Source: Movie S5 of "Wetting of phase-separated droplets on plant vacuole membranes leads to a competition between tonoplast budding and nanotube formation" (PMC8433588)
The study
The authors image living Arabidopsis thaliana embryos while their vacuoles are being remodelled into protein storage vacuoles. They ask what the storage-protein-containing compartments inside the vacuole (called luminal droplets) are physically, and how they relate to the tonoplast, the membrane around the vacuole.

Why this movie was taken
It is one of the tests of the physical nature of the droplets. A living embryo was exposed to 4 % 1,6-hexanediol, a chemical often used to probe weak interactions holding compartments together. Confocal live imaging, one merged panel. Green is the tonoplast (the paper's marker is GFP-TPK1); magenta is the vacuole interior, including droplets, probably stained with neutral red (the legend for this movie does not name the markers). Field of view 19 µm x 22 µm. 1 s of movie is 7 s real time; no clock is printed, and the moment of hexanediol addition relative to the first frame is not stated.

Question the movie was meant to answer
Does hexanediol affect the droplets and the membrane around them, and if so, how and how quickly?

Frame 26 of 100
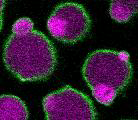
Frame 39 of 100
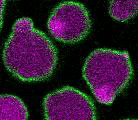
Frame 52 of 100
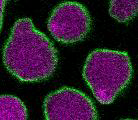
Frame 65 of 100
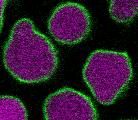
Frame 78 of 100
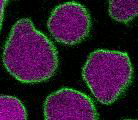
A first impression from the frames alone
One bud relaxes on one side only, and its inner notch long outlives the droplet stain. Seen: the bud starts with creases on both sides. The outer flank straightens by about frames 39-43, whereas the notch facing the top vacuole stays sharp well after excess stain is gone and only becomes shallow late. A single falling interfacial tension should release both sides of an axisymmetric neck similarly. Inference: the notch may be pinned by a tether, a contact with something unlabelled in the narrow gap to the neighbouring vacuole, or a lasting membrane domain. An off-centre optical section is a simpler alternative.

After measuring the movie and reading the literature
One bud's two creases relax at different rates
When the liquid droplet in one plant vacuole bud was dissolved, the crease on one side of the bud flattened about as fast as the droplet faded, while the deeper crease on the other side took about twice as long, for a reason this single recording cannot show.

What decides the cause could not be tested here: there is no z-stack, no actin or organelle marker, and no second dissolution movie. What follows is a confirmed observation with an open cause.

Storage droplets pull the tonoplast into buds with a crease where the droplet surface meets the membrane. The paper says that these ridges disappear concomitantly with dissolution in hexanediol. In one of three buds measured, this is not strictly so. The outer crease of the left vacuole's main bud, about 0.4 µm deep, loses half its depth by frame 34. The opposite notch, about 0.7 µm deep, is still about 0.5 µm deep at frames 46-65, when at least 90 % of the bud's excess stain is gone, and about 0.2 µm at the end. Decay constants are 37 and 81 frames when fitted only to frames 1-60, before a small field-wide change in section area. No excess stain is left at the notch.

The first reader's wording needs correction. The creases were unequal from the start, and the notch is slow rather than fixed.

A fixed off-centre plane through a symmetric neck cannot create a one-sided crease, because such a section is mirror-symmetric. A shifting plane through an asymmetric neck can contribute: rims sharpen and section areas grow during the movie. Notch brightness is shared by similarly oriented rims of other vacuoles.

The other buds give no simple rule. In the right vacuole's bud the shallower, neighbour-facing side keeps twice the fraction of its depth (0.44 against 0.22), though only tens of nanometres are involved; the left vacuole's lower bud flattens on both sides. So neither starting depth nor a nearby vacuole predicts the slow side. These numbers count against my own preferred account as well as against the neighbour idea.

That account, held at about even odds, is damped rounding of an initially asymmetric shape in uneven cytoplasm. The outer flank may have been unloaded early by the second bud, which vanished as it began to relax. Droplet-free vacuoles in other movies keep concave or lobed outlines. A compliant tether or obstacle remains possible. The authors already name cytoskeletal linkages, cytosol viscoelasticity and oil bodies as factors that may slow tonoplast deformation, and an actin-binding protein is known at constricted root tonoplasts.

The residue of novelty is small: one crease that outlasts its droplet. Z-stacks of many buds, with and without actin disruption, would settle it.

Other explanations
1. External constraint at the notch (actin tether, oil body, ER): about 20 %. For: slow side; tonoplast-actin linkers exist. Against: the apex moves and keeps flattening, and depth has no resolved floor (0±87 nm), so a rigid lasting pin is unlikely; a compliant one is open. No marker.
2. Flank facing a neighbouring vacuole is slowed: about 10 %. My earlier statement that the right vacuole's bud relaxes equally on both sides was wrong: its neighbour-facing left flank keeps about twice the fraction of depth (0.44 versus 0.22 at 46-60; 0.41 versus 0.18 at 61-65). Against: the difference is only tens of nm; in the left vacuole's lower bud the right side, towards the bottom vacuole, was if anything faster (0.02 versus 0.13 at 26-35), so 2 of 3 buds fit, which is not evidence of a rule; the notch is a mean 2.2-2.5 µm from the top vacuole.
3. Changing optical section: about 15 %. A fixed off-centre plane through a body of revolution gives a mirror-symmetric section (geometric argument), so it cannot make a one-sided crease. A moving plane through an already asymmetric neck can: the left vacuole's rim narrows (917->560 nm left, 1156->797 nm right) as its area grows 49->60 µm2, and the top vacuole does likewise (837->678 nm, 26->32 µm2). True swelling would also raise area.
4. Lasting membrane domain: under 5 %. The notch rim is brighter (140-169 versus 113-115), but up-facing or upper-right-facing rims are bright on all three vacuoles. An unlabelled lipid domain is untested.
5. Droplet material left at the notch: under 3 %. Stain in the two halves of the bud falls together (2.95/2.81 to 0.90/0.83 at 46-50). Against this rejection: late stain beside the notch is slightly higher than beside the left crease (about 0.99 versus 0.81), still no more than lumen level.

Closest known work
Nearest: PMC8433588 (opened), the source: ridge loss on dissolution and possible drag or steric constraint are stated; left as new is only that, in 1 of 3 measured buds, one crease outlasts the droplet stain and its opposite crease. PMC6801981 (opened, passages): NET4A, an actin-binding protein, is enriched at constricted tonoplast in Arabidopsis root cells and affects vacuole shape; no droplets, dissolution or relaxation. PMC9965763 (opened, passages): review of condensate-membrane wetting, high curvature at the contact line, axisymmetric theory; no cellular neck after dissolution in the passages read. PMC10511709 (abstract only): NET4-RabG3 links actin to the tonoplast in guard cells.

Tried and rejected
A threshold contour merged the left and top vacuoles and was discarded; replaced by a watershed ridge tracer whose overlays follow the membrane. An unmatched brightness comparison was redone by membrane orientation. My first claim that the right vacuole's bud relaxes equally on both sides did not survive normalisation to starting depth and is withdrawn. Droplet residue at the notch was tested and not found. A fixed section plane, saturation and repeated frames were rejected. One S7 block (frames 11-15) has a distorted trace at the vacuole contact and is not used.

